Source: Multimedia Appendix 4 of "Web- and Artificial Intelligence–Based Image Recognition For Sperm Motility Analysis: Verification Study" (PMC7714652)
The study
The authors test a smartphone-based home sperm test (Bemaner), in which videos are uploaded to a cloud server and analysed by an image recognition algorithm. They compare its output with grades given to 47 deidentified user videos by a male-fertility expert.

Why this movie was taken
It is one of six example videos, one for each grade on the expert's 0 to 5 scale, which is based on how much of the field of vision is occupied by motile sperm. It shows human semen, by protocol left to liquefy for 30 minutes and held between two biochip cups in a space 10 micrometres deep, meant to hold a single layer of sperm. It is a single view filmed by a phone through the microscope module; no fluorescent marker or stain is mentioned. The donor's details and original semen measurements are not available. Frame interval, duration and scale bar are not given.

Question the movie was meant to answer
How many of the sperm in the field of vision are moving, and how much of the field do moving sperm occupy?

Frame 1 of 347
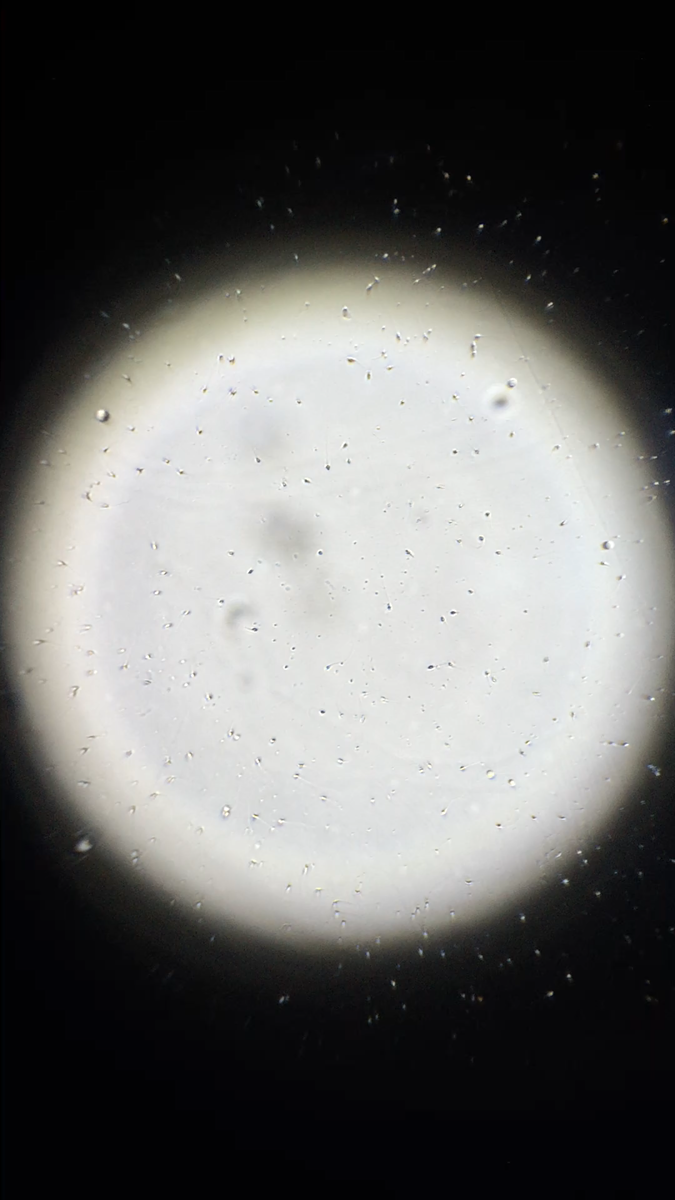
These are human sperm suspended in liquefied semen, each a compact DNA-carrying head driven by a midpiece packed with mitochondria and a long flagellum. In a working sperm, dynein motors burn ATP to slide the axoneme's microtubules past one another; alternating this sliding between the two sides sends bends down the tail and pushes the cell forward. Liquefaction matters because prostate proteases, chiefly PSA, cut the semenogelin gel that otherwise traps sperm after ejaculation. The 10-micrometre chamber keeps swimmers near one plane, so the test can ask what share of them move and how much of the field they occupy.

Here the sperm are spread thinly but widely, probably a few hundred heads with open fluid between them. Fine tails trail from some heads, and the unstained cells also show as bright, light-scattering specks in the dark margin, so the population extends beyond the lit disc. Most sperm lie singly, with a few close pairs or short rows and no large clumps, which gives little sign of extensive agglutination or residual gel. The few larger round bodies could be leukocytes, immature germ cells, droplets or bubbles. A single frame cannot separate live swimmers from immotile or dead sperm; displacement in later frames must do that.

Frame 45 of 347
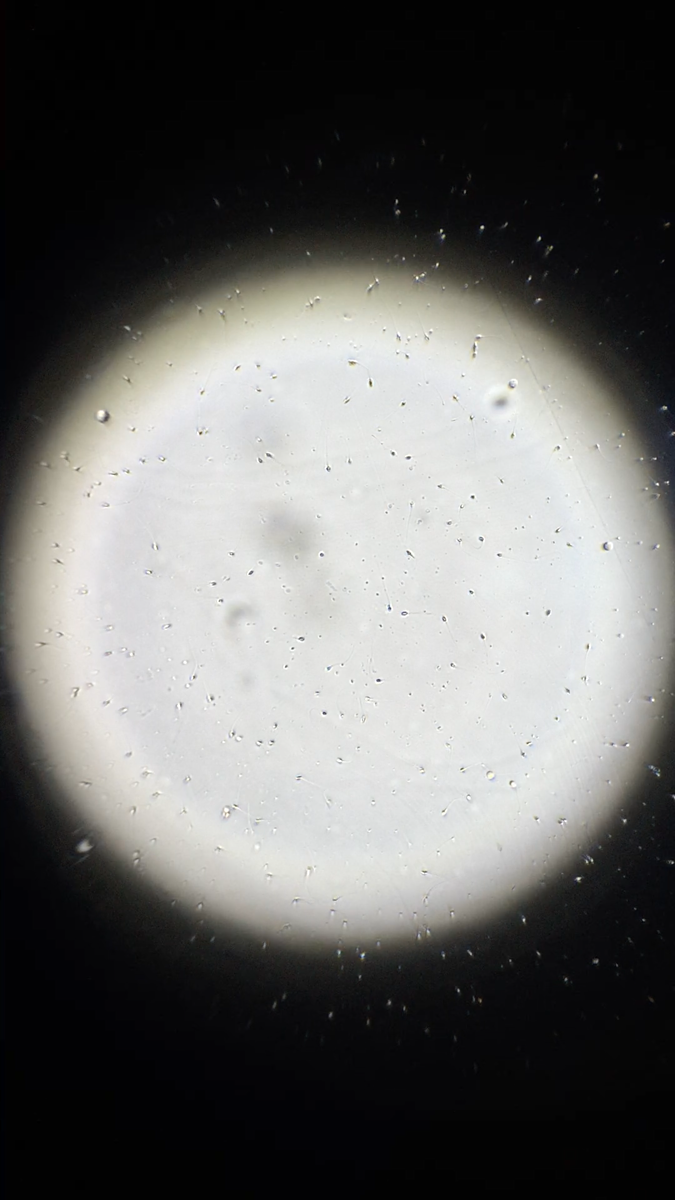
The sperm now separate into swimmers and cells that stay put. Many heads have left their starting places and others occupy fluid that was empty, in the centre and out toward the margin alike, with the arrangement changing throughout the interval. The large round bodies and many sperm between the swimmers hold position, which argues against bulk flow or stage drift. The displaced cells are therefore most likely propelled by their own beating flagella, so dynein is working and ATP is available in a substantial share of this sample, roughly a third of the bodies that can be followed.

Not all live cells make headway. Midway between the centre and the lower margin, one sperm swims tight circles two to three head lengths across, about one turn every 17 frames, its tail whipping into view at changing angles; right of and below the centre, two others swing their heads widely for little gain. Such cells have strong axonemes but an asymmetric beat, so most thrust goes into turning. The still sperm, including a short row near the upper edge, may be dead, short of ATP, defective in the axoneme, or stuck to the chamber. Without a frame interval or scale, true speeds cannot be given.

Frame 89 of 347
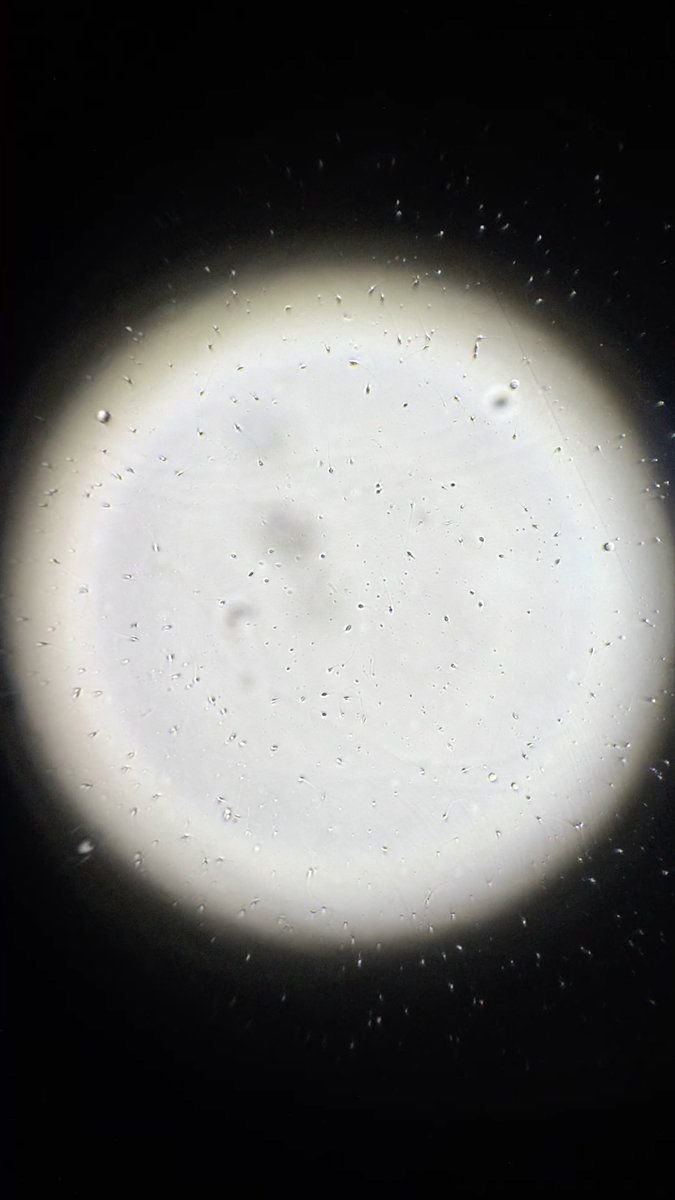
The motile sperm keep swimming, and their lack of a shared direction fits independently beating flagella better than a current. Heads that lay just below the centre have moved off and others have come in, with similar turnover toward the margin, while the round bodies hold position. Sustained motion means these cells keep replacing the ATP their dyneins spend; in human sperm generally, glycolysis along the tail, fed partly by seminal fructose, supplies much of it alongside midpiece mitochondria.

Above the centre, two swimmers approach head-on, meet by about frame 55 and turn downward together. They then travel side by side, their heads only about one to one and a half head lengths apart, to the end of the interval. Both heads were free swimmers before the meeting, so this is probably contact and shared fluid flow steering two beating cells, although a brief sticky attachment is not excluded.

Many non-progressing sperm, including the short row near the upper edge, are still in place, so a brief pause is less likely than death, a defective axoneme or adhesion to the chamber. No clear rise or fall in the moving share is evident.

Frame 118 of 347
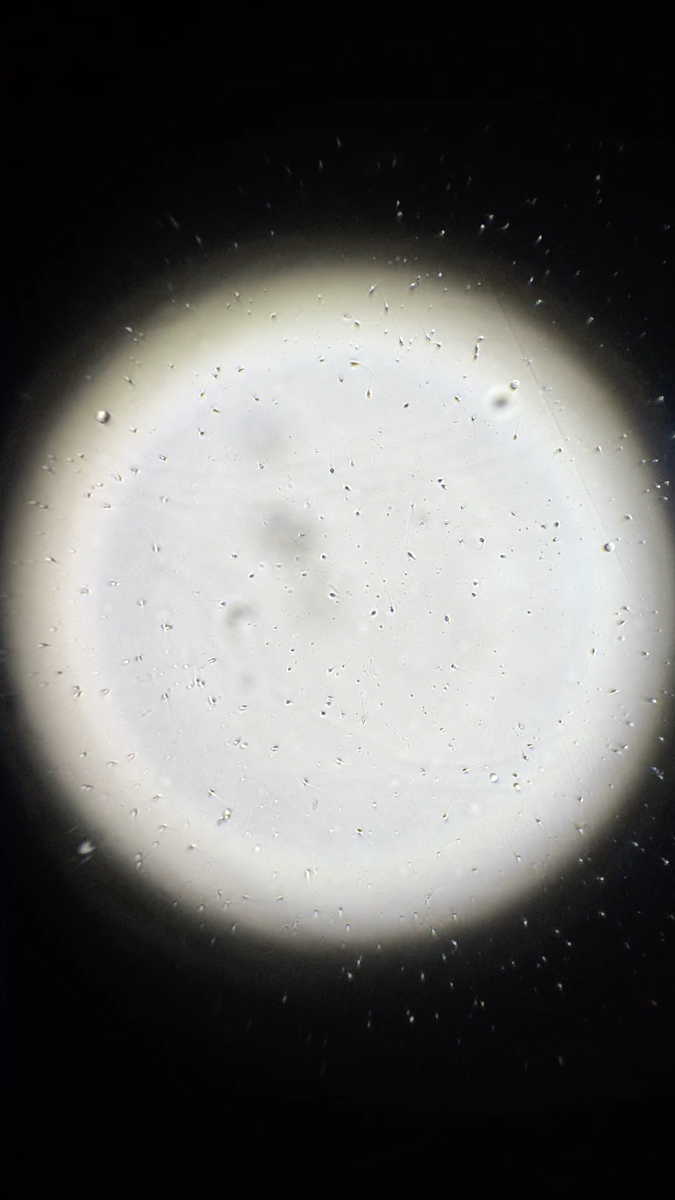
The paired swimmers above the centre have come apart. Their heads overlap until about frame 100, then one leaves sideways and slightly upward while the other continues downward, and by the end they are three to four head lengths apart. They had swum together for some 50 frames, so contact can hold or steer two sperm for a while, but each flagellum still had enough thrust to part, and lasting agglutination by antibodies or mucus need not be invoked.

Toward the lower margin, a sperm reaches one of the large round bodies, edges around its rim and emerges on the far side, while the body stays put. An object in the way can turn a swimmer, because thrust pressing the head against a curved surface tends to slide it along; specific binding is possible but not shown.

Sperm elsewhere continue to change places, yet the row near the upper edge and many single heads remain fixed. The sample still looks mixed, with no clear change in motile share. For most fixed cells the frames do not resolve whether the tail is beating, so live but adherent sperm cannot be separated from dead ones.

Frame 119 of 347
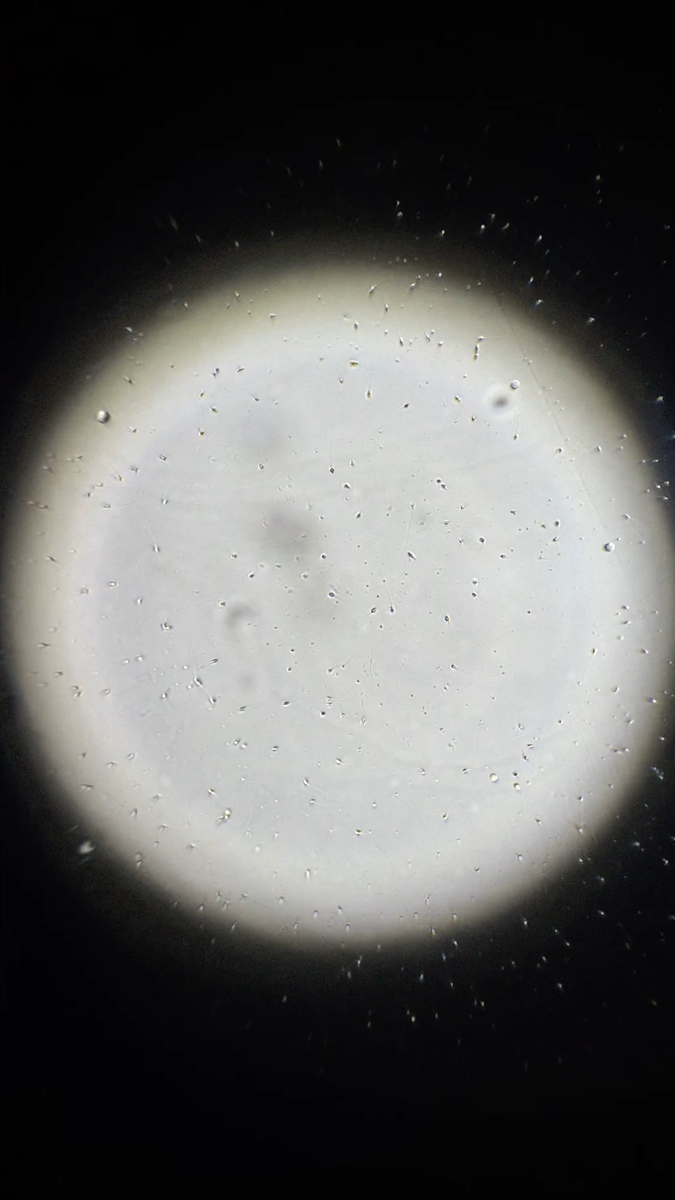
Over this single frame step the sperm gain little ground, and most heads, including the row near the upper edge, hold position. A few swimmers appear to advance by only a fraction of a head length. Two neighbours above the centre seem to shift in roughly opposite directions, while a sperm below and left of centre edges away from its trailing tail, as expected if each cell is pushed by its own flagellum and not carried by a current.

In the small group left of centre and below it, a slow swimmer arriving from the lower right has reached a fixed head and now overlaps it, its tail trailing behind it. The faint tails here therefore belong to two crossing cells, one working and one still, and changes in them are no sign that the fixed cell is beating. The motile share shows no change.

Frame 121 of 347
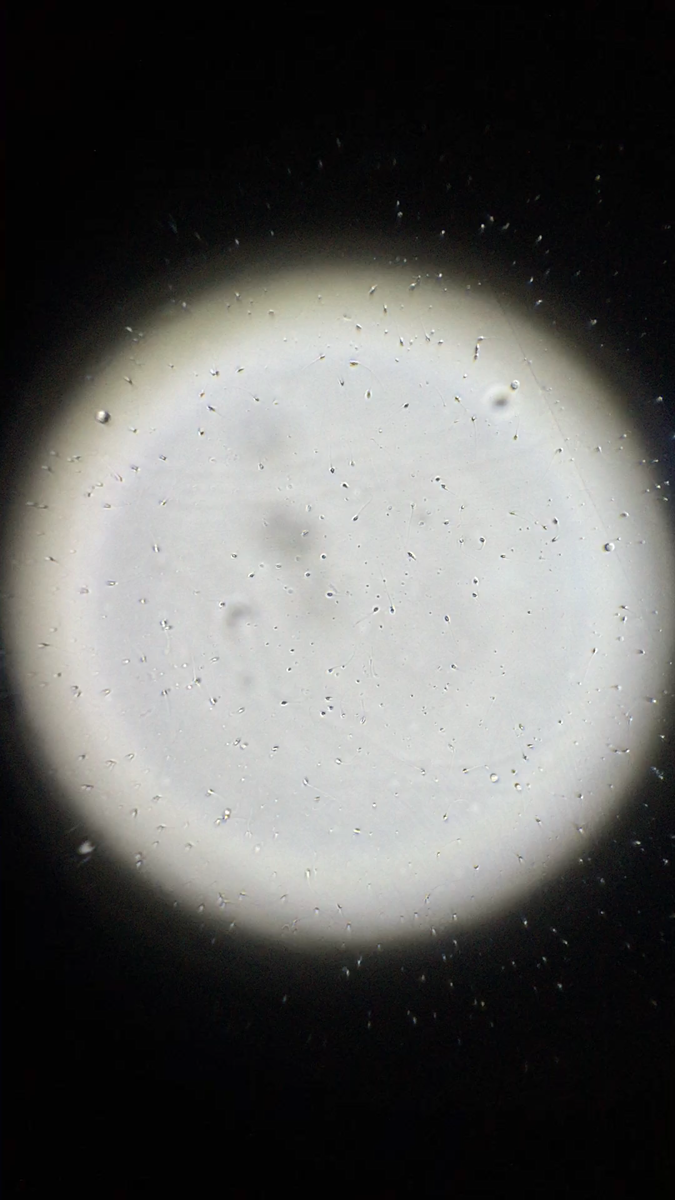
Over these two frames the swimmers gain only a fraction of a head length, but several heads can be matched to their tails, showing which way each flagellum pushes. Just above the centre, one sperm edges down and to the left with its tail trailing up and to the right. Another, below and left of centre, continues leftward away from its tail. Near the centre, a third seems to inch up and to the right ahead of a long tail. Such differing, head-first courses fit self-propulsion by bends travelling from head to tail, not drift.

In the small group left of centre and below it, the slow swimmer lies almost on top of the fixed head it met, so the two look like one, and the line trailing to the lower right is the swimmer's own tail. The encounter shows a motile sperm sliding over an immotile one, not a tethered cell beating.

The row near the upper edge remains still, and the motile share shows no visible change.

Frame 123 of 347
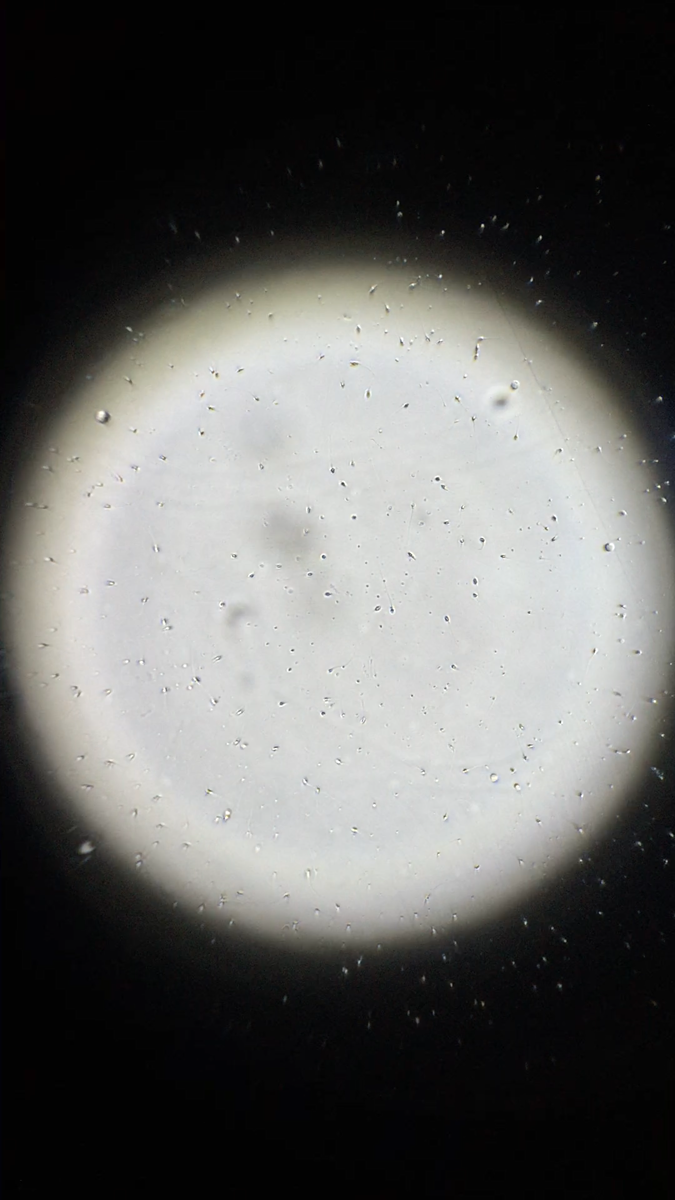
Several flagella appear to be beating through this brief step, though their heads advance only a small fraction of a length. The sperm just above the centre edges further down and to the left, and the one below and left of centre creeps on leftward, so both keep the courses noted earlier. Near the centre, the sperm inching up and to the right loses sight of its long tail, while its close neighbour keeps a fixed head and an almost unchanged, straight tail.

Because these two lie side by side, a general focus change explains the difference poorly. The first tail has probably swept out of focus as dynein-driven bends travelled along it; the second may belong to a dead or ATP-depleted cell, although so few frames cannot exclude a slow or paused beat. Just below the centre, the tails of slow swimmers likewise change in length and shape, while a stationary sperm close by keeps its tail straight. The contrast again separates working from still axonemes. The motile share shows no change.

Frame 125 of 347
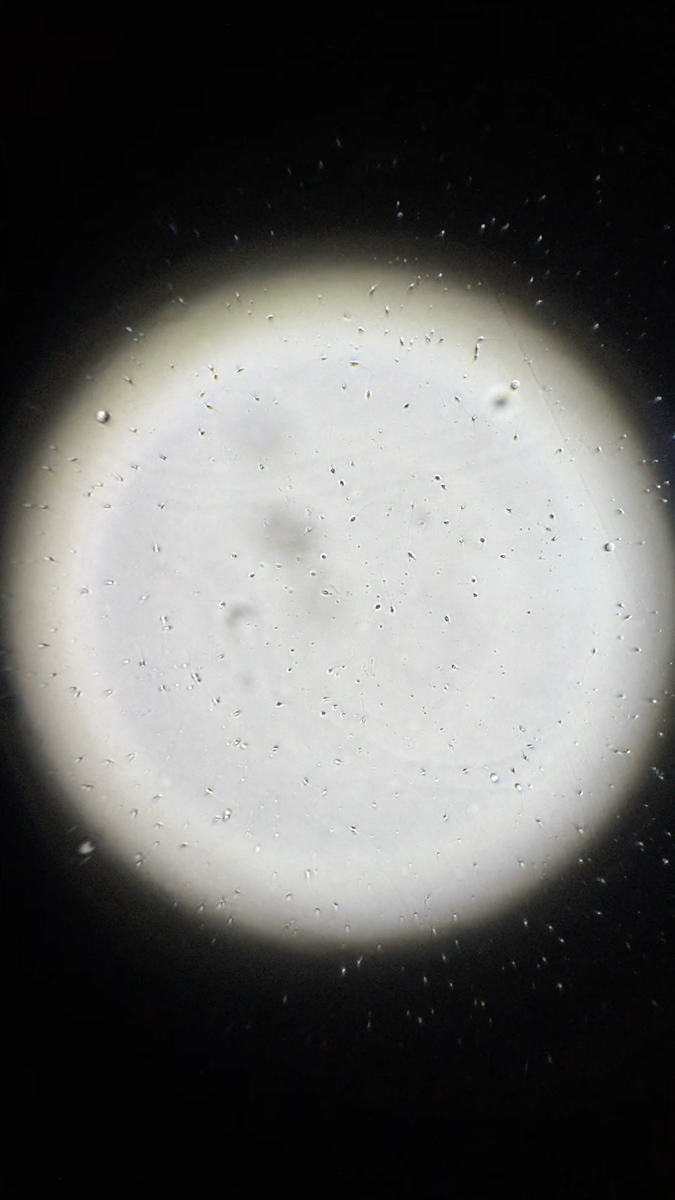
The motile sperm keep their separate courses, and two more flagella come into view behind moving heads. The sperm just above the centre edges slightly further down and to the left, its tail now visible up and to the right. Below it, another head shifts slightly left and up, and by the end a curved tail shows on its trailing side. Such bends fit an axoneme that is actively beating, with dynein sliding one side and then the other. The sperm below and left of centre also continues leftward.

Near the centre, the sperm creeping upward still shows no clear tail, while its neighbour's head and straight tail hardly change. This still fits one working flagellum beside a quiescent one, though beating too fast for the exposure could hide the first tail as well as defocus could.

The row near the upper edge stays put, and the motile share shows no change.

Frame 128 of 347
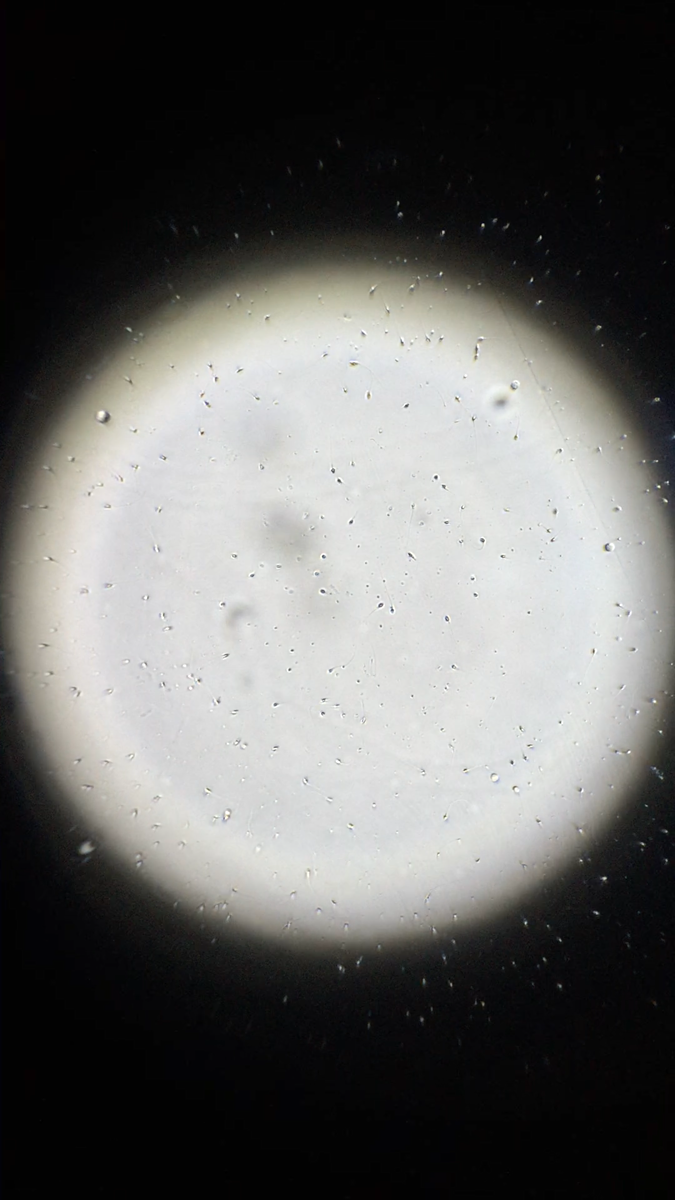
The moving sperm probably roll as they swim, as well as beating their tails. Near the centre, the sperm creeping up and to the right keeps switching between a bright-centred head and a solid dark one, about once every four frames since frame 118, and its tail reappears behind it; its neighbour's head and straight tail do not change. A repeated rhythm in one cell beside a steady one cannot be a focus change of the whole field. Human sperm heads are flattened, so a beat that is partly out of plane turns the cell from face to edge. A head that only rocks or bobs with each beat could flicker similarly, and a single focal plane cannot give the direction of rotation [PMC10729817].

Just above the centre, the sperm heading down and to the left loses its visible tail and then shows it again, as might happen when a beating flagellum sweeps through focus. The swimmer below and left of centre continues leftward. The row near the upper edge stays put, and the motile share shows no change.

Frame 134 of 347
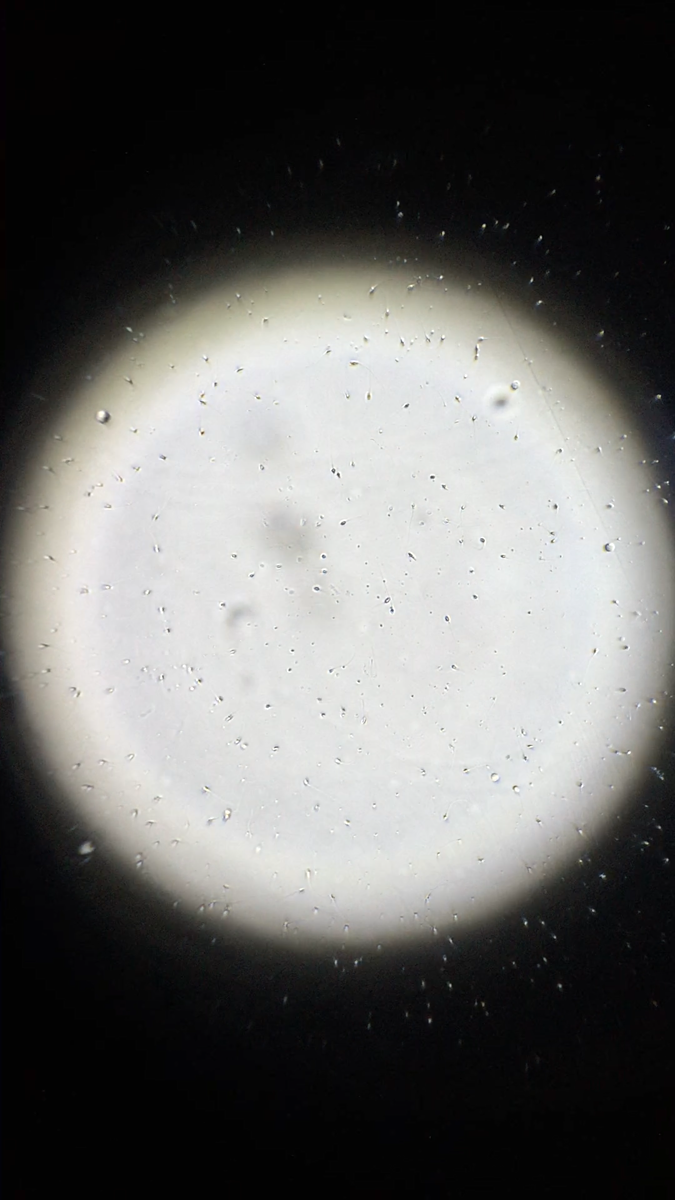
The swimmers turn their small steps into steady progress, with several flagella giving continuous thrust. The bright-centred sperm just below and left of the one above centre moves left and slightly up by a nearly equal amount at each step, while the one above centre heads almost straight left. Each gains about one head length. Human sperm heads are 4 to 5 micrometres long, so if the phone recorded near 30 frames per second (a guess), this is roughly 20 to 25 micrometres per second, plausible for progressive sperm.

Near the centre, the sperm moving up and to the right now runs along the side of its neighbour, which stays fixed. Its head goes on alternating between solid and bright-centred through the encounter, so it probably keeps rolling or rocking with each beat even in contact. Above and to the right of centre, one of two close sperm edges left while its partner stays put.

The row near the upper edge remains still, and the motile share shows no change.

